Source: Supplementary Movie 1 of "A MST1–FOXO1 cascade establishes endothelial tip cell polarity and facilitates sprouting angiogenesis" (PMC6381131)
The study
The authors ask how endothelial cells at the front of growing blood vessels are directed, and test the roles of the kinase MST1 and the transcription factor FOXO1 in mouse retina and in cultured primary human umbilical vein endothelial cells (HUVECs).

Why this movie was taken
It is the control in a wound scratch assay that also includes MST1 and FOXO1 knockdown cells. The frames are labelled siCont: HUVECs transfected with control (GL2) siRNA. A confluent layer was scratched with a 200 µl pipette tip, washed twice and filmed in EGM2 medium at 37 °C. Single panel, phase contrast, no fluorescent marker; the cell-poor vertical band in the first frame is the scratch. The methods give one image every 10 min for 15 h, but the file has 180 frames (about 173 distinct), so the interval per frame is unsure. No clock or scale bar is visible in the frames supplied.

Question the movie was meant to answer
How do control endothelial cells on either side of a scratch behave over time, in shape, orientation and movement, and does the width of the gap change?

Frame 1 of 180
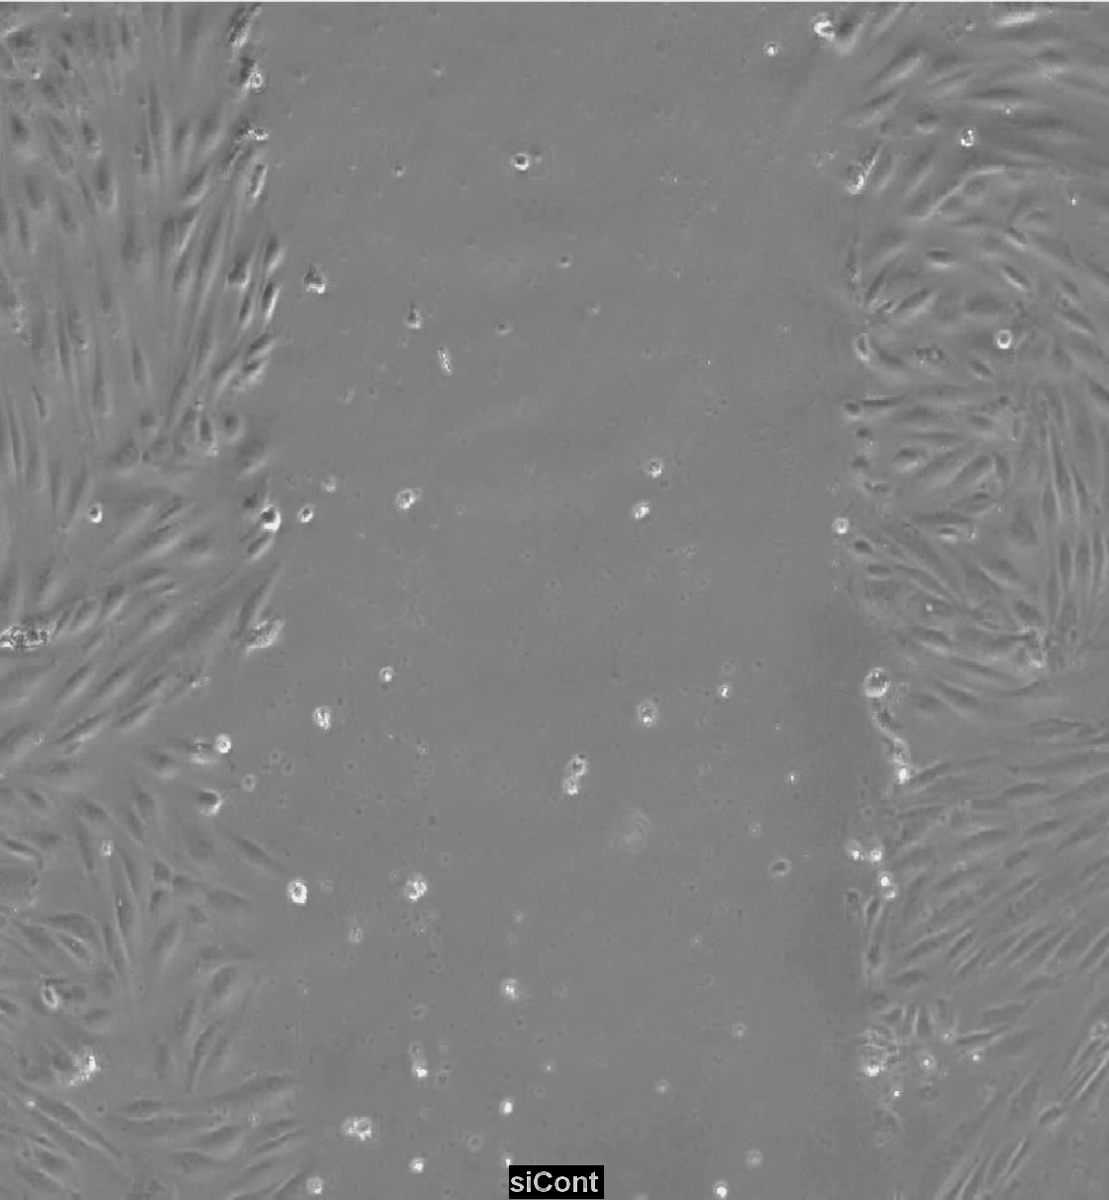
These primary human endothelial cells form a flat sheet that has just lost a strip of neighbours. In an intact monolayer, VE-cadherin junctions couple each cell to those around it, and contact restrains migration and division. A scratch removes that restraint along one edge. In other endothelial wound assays, edge cells then activate Rac, push actin-rich lamellipodia over the free substrate and turn their front-rear axis toward the gap, while followers are drawn along through junctions. The growth factors in EGM2 support this movement. Cells here received control siRNA, so they set the baseline for judging whether MST1 or FOXO1 loss disturbs direction or speed.

At this point the sheet is wounded but has not visibly responded. Both margins are fairly straight, and the gap holds no spread cells, only small rounded, phase-bright bodies that are probably detached or dying cells and fragments left after washing. Some margin cells are rounded or crumpled, probably from the pipette tip. Behind them, spindle-shaped cells lie in locally aligned, swirling groups; many along one margin run parallel to the cut rather than into it, so the sheet's earlier packing still sets orientation. No broad lamellipodia are evident yet, although thin ones give little phase contrast.

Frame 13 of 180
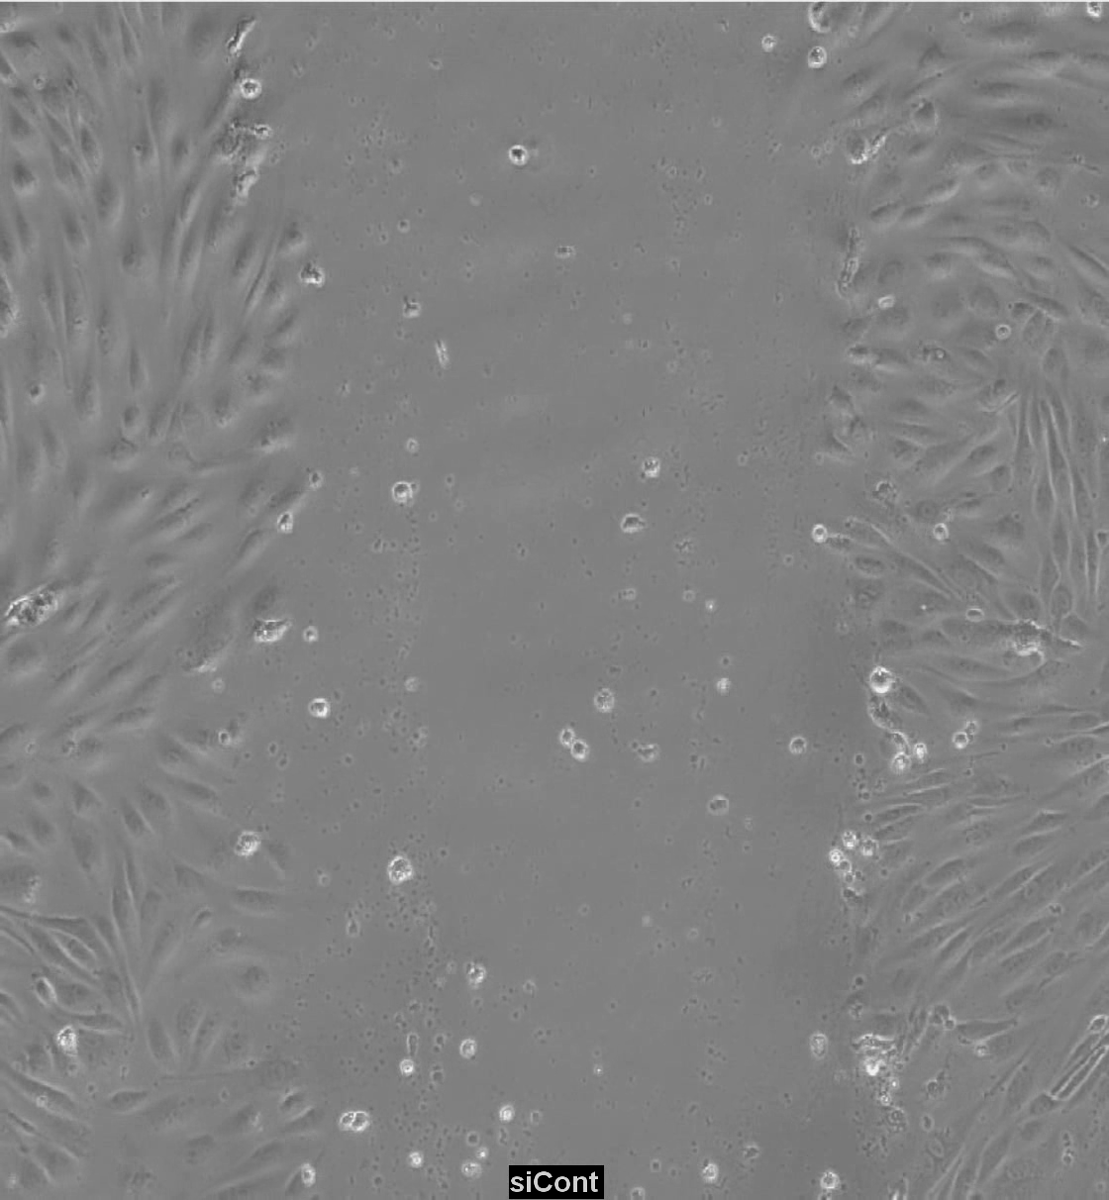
The margin cells have begun to respond, first by re-spreading and then by edging into the gap. Along the upper and middle left margin, cells that were narrow and crumpled are now flatter and broader, and their front lies slightly farther over the bare substrate; on the opposite side, a few cells also protrude past the old cut line. So much of the crumpling was recoverable, although the topmost left margin still holds collapsed material and lags. Flattening at a free edge probably reflects new integrin adhesions and Rac-driven actin protrusion, but phase contrast cannot show either.

At the lower left margin, a spread cell extends beyond a rounded body that had sat at its tip, and the body shifts back over it, perhaps carried by rearward flow on the cell's upper surface.

The advance is gradual, uneven and small, so the gap narrows only slightly. Most cells behind keep their earlier alignment, suggesting that guidance toward the gap has not yet spread deep into the sheet.

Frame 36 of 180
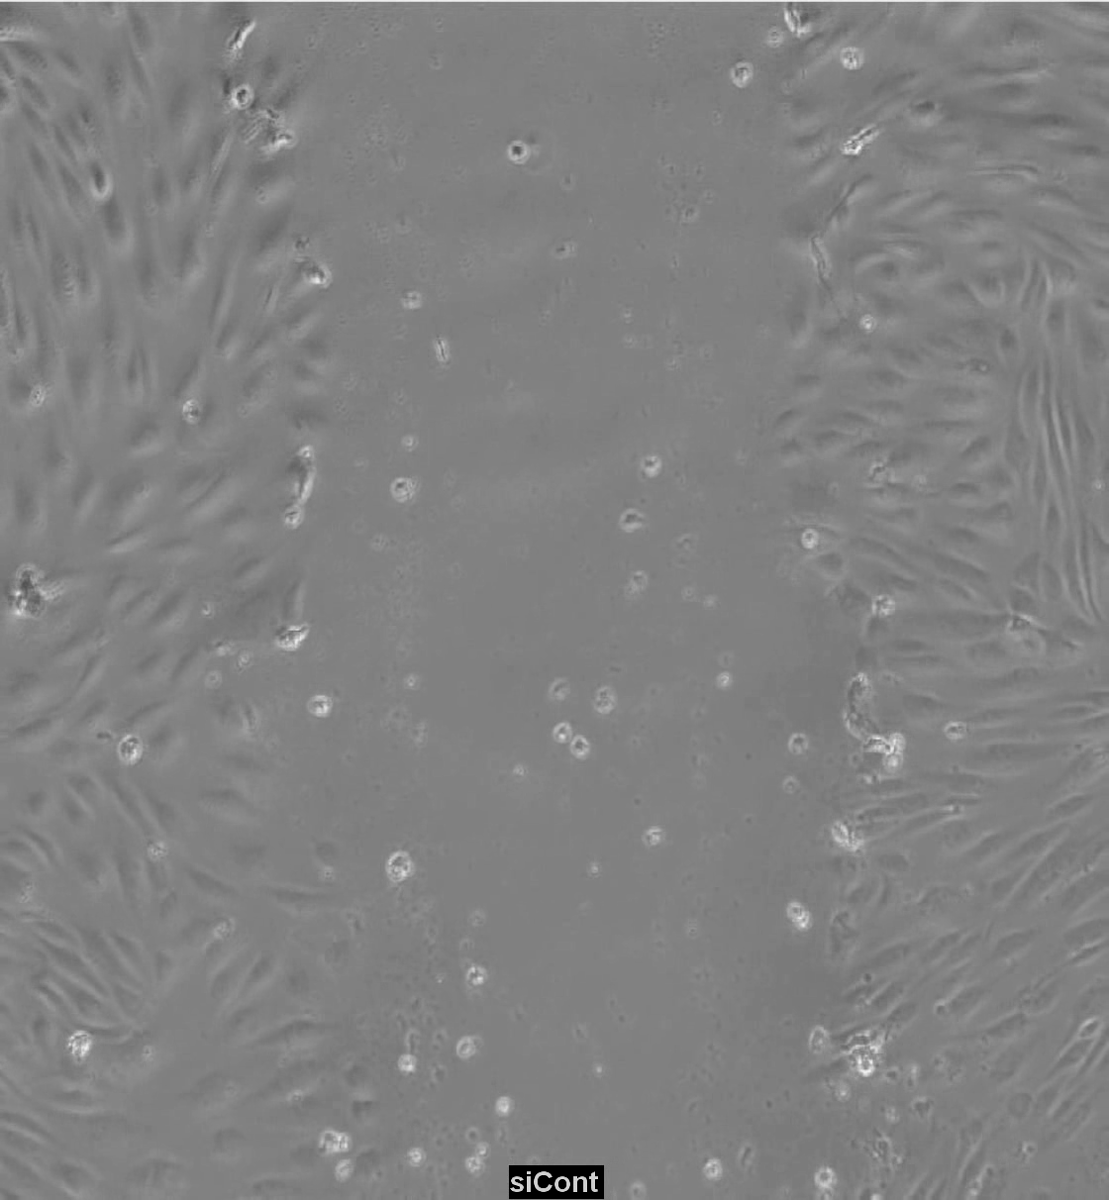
The sheet now closes the gap as a connected front, with both margins moving inward by collective migration. Two stretches lead about equally, the upper right margin and the lower left one, while the lower right margin moves at roughly half their speed. Even at the topmost left edge, which had lagged, flat cells now extend past the collapsed material. Margin bodies, including a wrinkled strand at the upper right, shift with the front, probably attached to moving cells, whereas loose bodies in mid-gap stay rounded and do not seed new cells.

Cells near the front look broader and more widely spaced, so spreading probably contributes as well as crawling, with junctions transmitting pull to followers. The lower right cells already point into the gap yet advance slowly, so elongation alone does not predict speed; debris or damaged edge cells may hold them back. Deeper cells, such as the right-hand bundle parallel to the cut, mostly keep their old alignment.

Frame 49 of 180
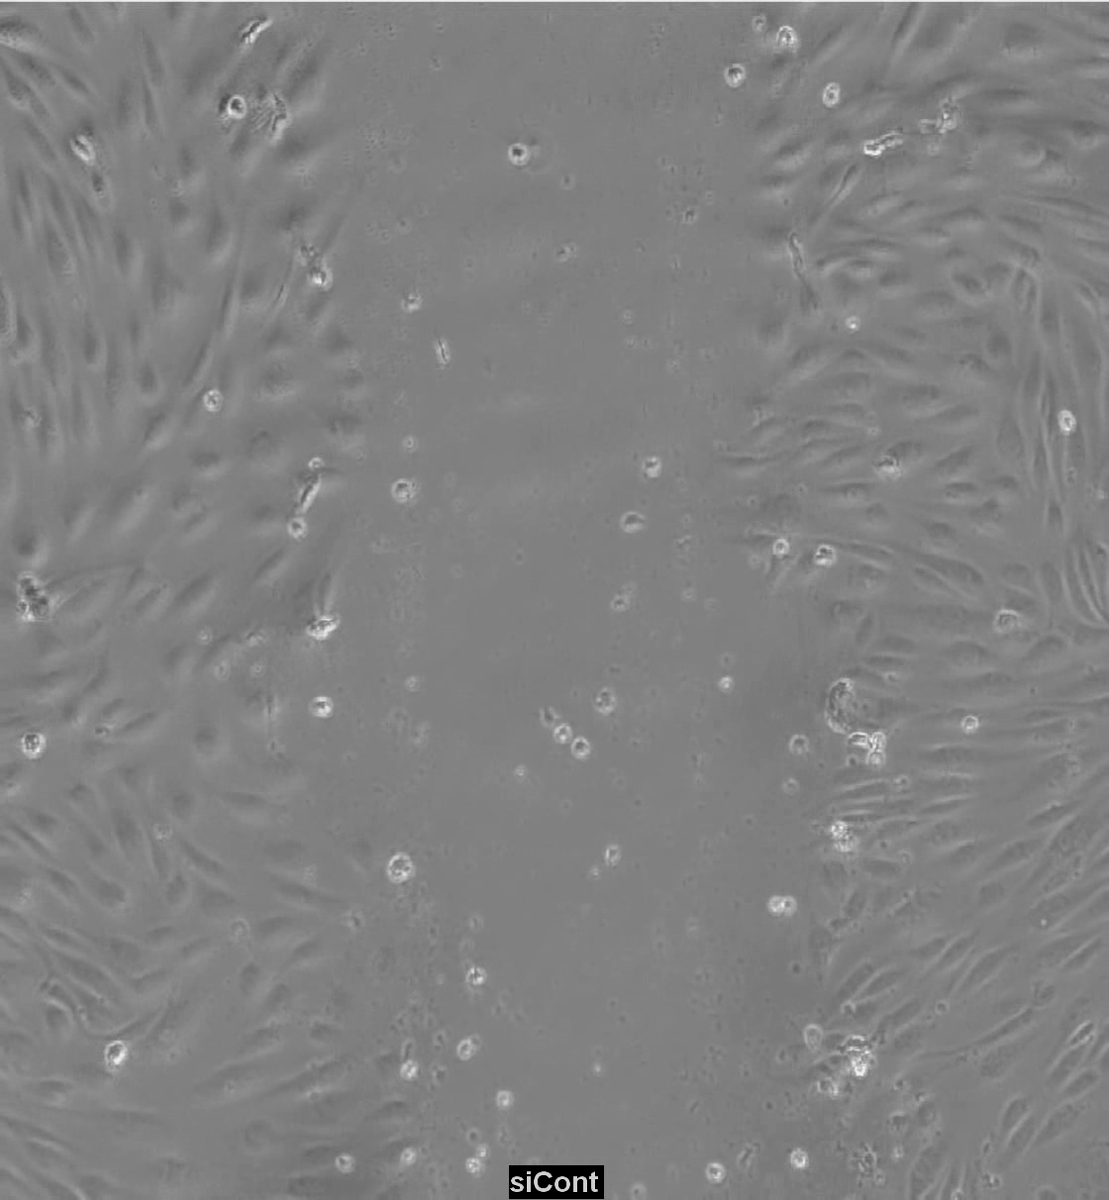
The front is now advancing faster than the cells far behind it, so both sheets stretch as they close the gap, which has narrowed by very roughly a fifth in the upper middle. On the left, margin cells move well past the old edge, while a follower marked by a phase-bright body at its rear end shifts by about half as much. On the upper right the first few rows keep up with the edge, but cells near the deep bundle move several times more slowly. This gradient fits front cells pulling on followers through adhesions and junctions, though followers may also crawl on their own.

Leading cells on the middle right lengthen into the gap, while the lower right edge still only creeps. Cells on the left overtake the crumpled strand, which mainly tilts, so margin bodies do not always travel with the front as I suggested earlier.

Deep in the right sheet, within the bundle parallel to the cut, a spindle cell brightens, shortens and rounds up over about half an hour. Mitosis or death could explain it; no daughters are visible.

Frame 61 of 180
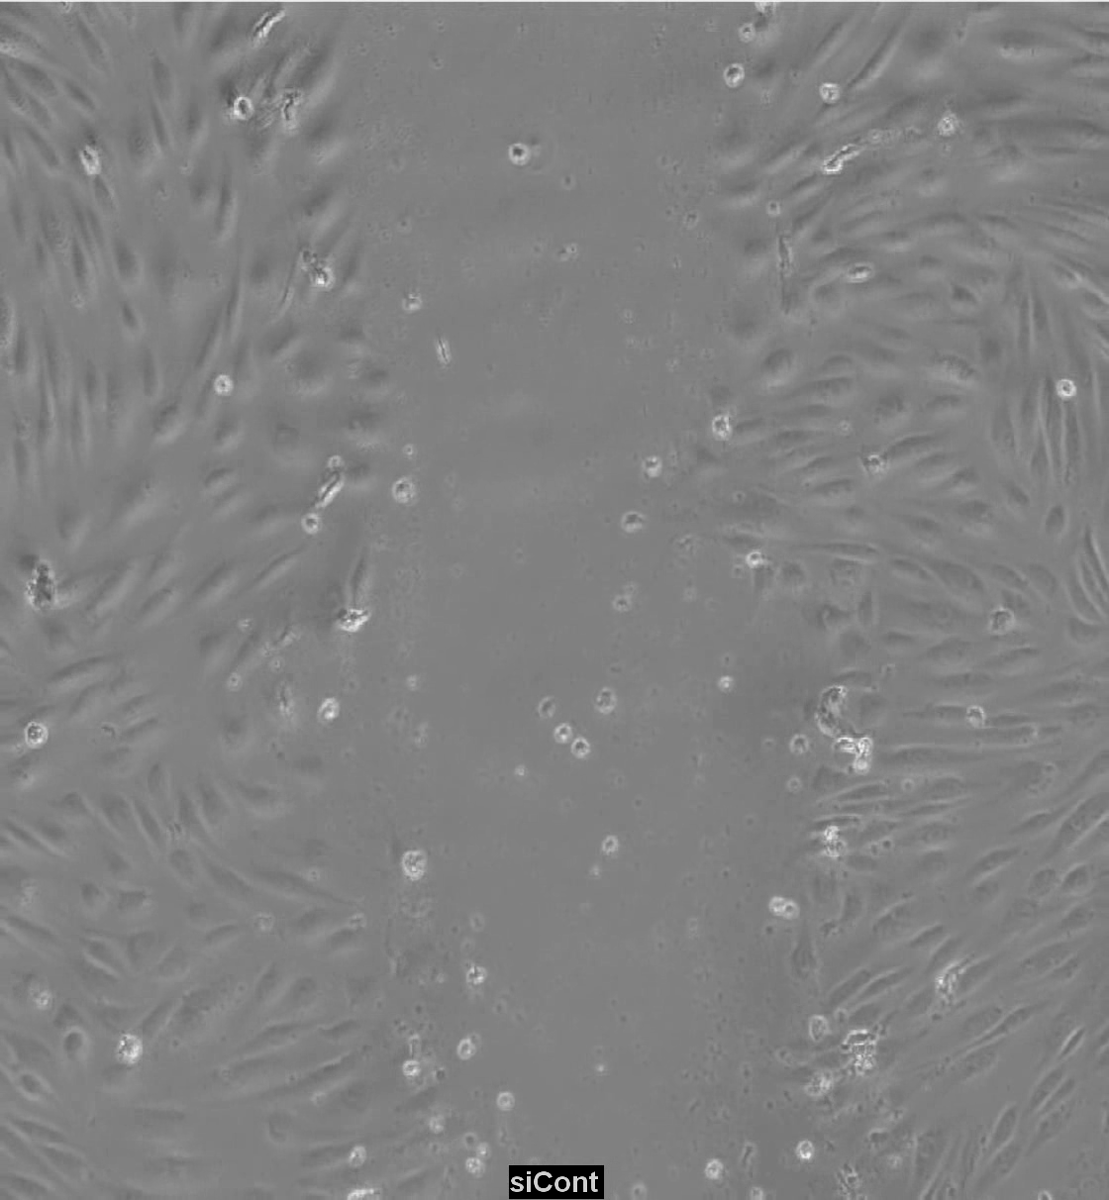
Both sheets keep closing the gap, most strongly at the upper right, where broad cells have passed the margin strands and the upper-middle gap is roughly a sixth narrower than at the previous note. The left edge also gains ground, most clearly at mid-height, but less at the top. Movement has spread back from the edge: in the right sheet, cells several rows behind now move inward almost as fast as the front, and those near the deep bundle at about half its speed, whereas they barely moved before. On the upper left the same spread has gone less far. In other cell sheets, advancing cells pull on their followers, which then polarise in turn (PMC5990758); a similar relay is probable here, though loosened crowding could also free the followers. Deep left cells keep their alignment along the cut, so turning toward the gap is still local.

The rounded cell beside the deep right bundle slides along the bundle's axis without producing daughters, which makes ordinary mitosis less likely; it may be a dead cell carried by neighbours. Another round body crosses the middle right sheet diagonally to the front, far faster than the cells around it, so it is probably loosely attached and not a marker of sheet movement. The debris-laden lower right edge only creeps.

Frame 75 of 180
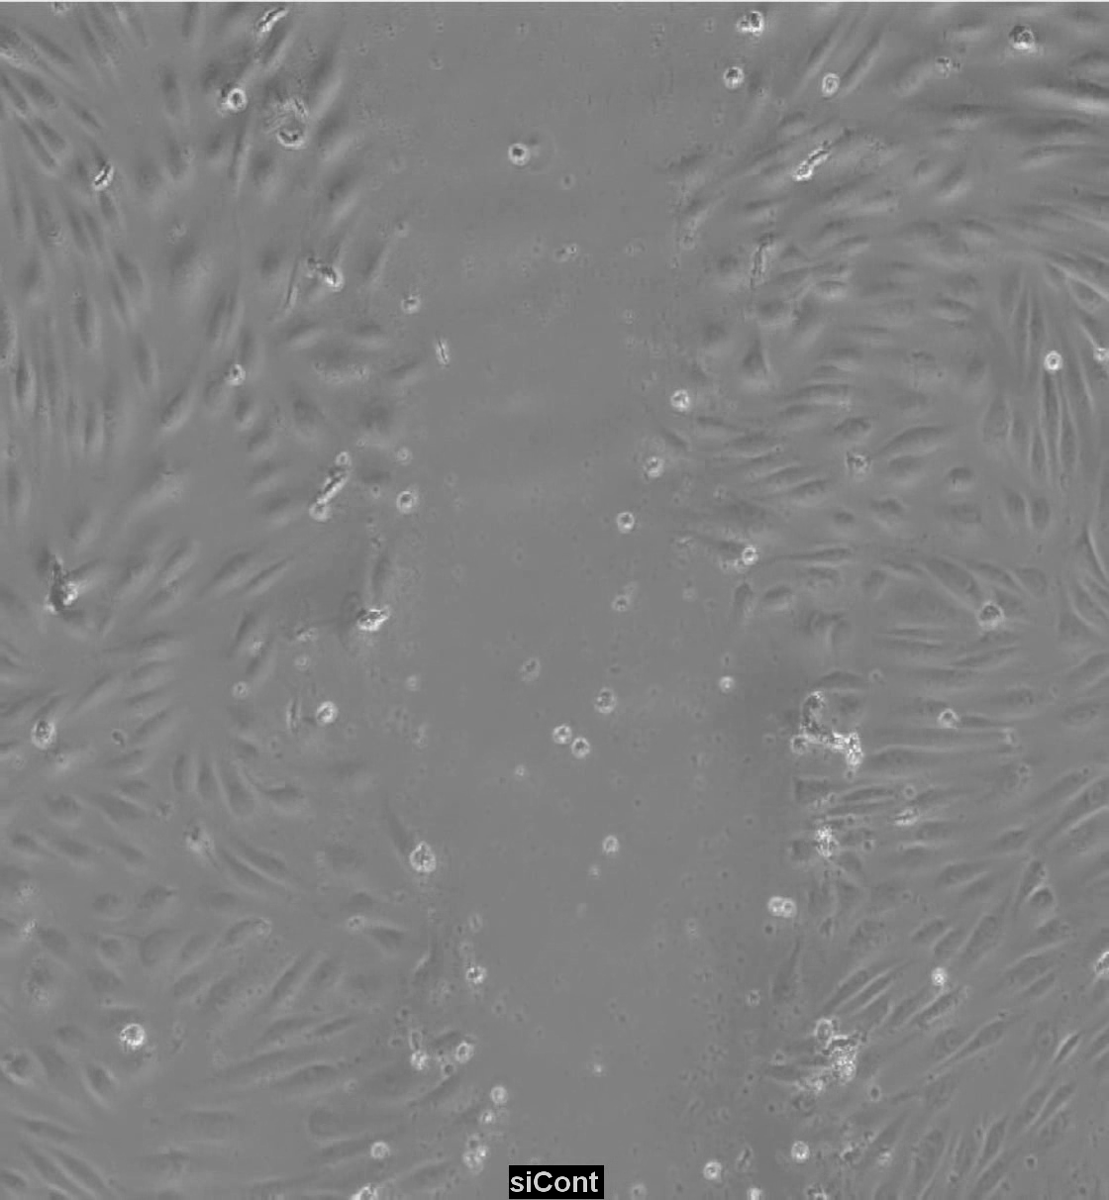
Movement is still reaching deeper into the sheets, so more rows of cells supply the advance. On the left, a dark clump and other bodies many rows back have shifted toward the gap, the clump by nearly as much as the phase-bright strand at the mid-height margin. On the right, cells next to the deep bundle now move almost as fast as those near the edge. Followers may be responding to pull through junctions, to loosened crowding, or to both; cell movement alone cannot separate these.

The upper right front still leads and carries margin bodies with it, while bodies in mid-gap stay put, and the gap in the upper middle narrows by very roughly a sixth. The lower right edge still only creeps past its debris.

A few rows behind the middle left margin, a flat cell rounds up, becomes two-lobed and gives two cells that flatten in place, all within about half an hour. This is a division, early in closure and away from the edge itself. One event adds little to the advance, but it shows that closure is not purely migration. Deep left cells still lie mostly along the cut, so they can shift toward the gap before reorienting.

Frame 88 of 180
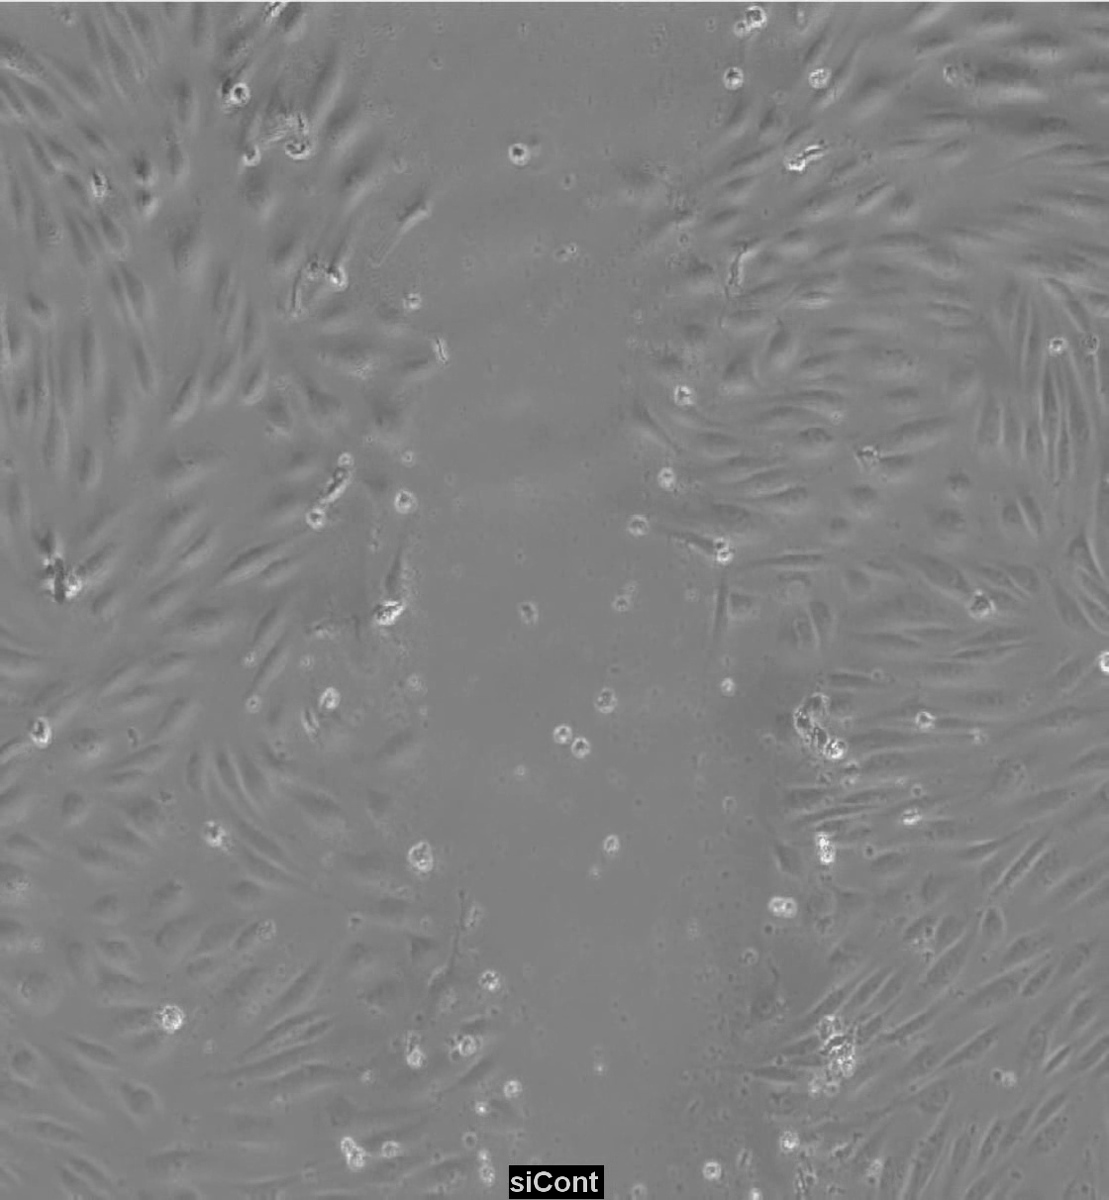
The margins are still closing the gap, but edge cells do not all head straight across it. At the upper left, a dark, narrow cell strides out obliquely from the margin, trailing thin fibres that look like retraction fibres. Other cells lengthen along the edge, one at the middle right and one sending a long process up the lower left margin. A free edge therefore invites protrusion without fixing its direction.

The right front remains the stronger one. At its middle, cells advance beneath two round bodies that shift backward, probably carried by rearward flow on the cell surface or simply displaced, so these bodies would understate the advance. The upper gap narrows by very roughly a fifth, while the debris-laden lower right still creeps.

Deep movement is patchier than I suggested: the left-hand clump now stalls, though some bodies in both sheets still shift inward. Followers probably advance in bouts, and the deep right bundle keeps its alignment along the cut.

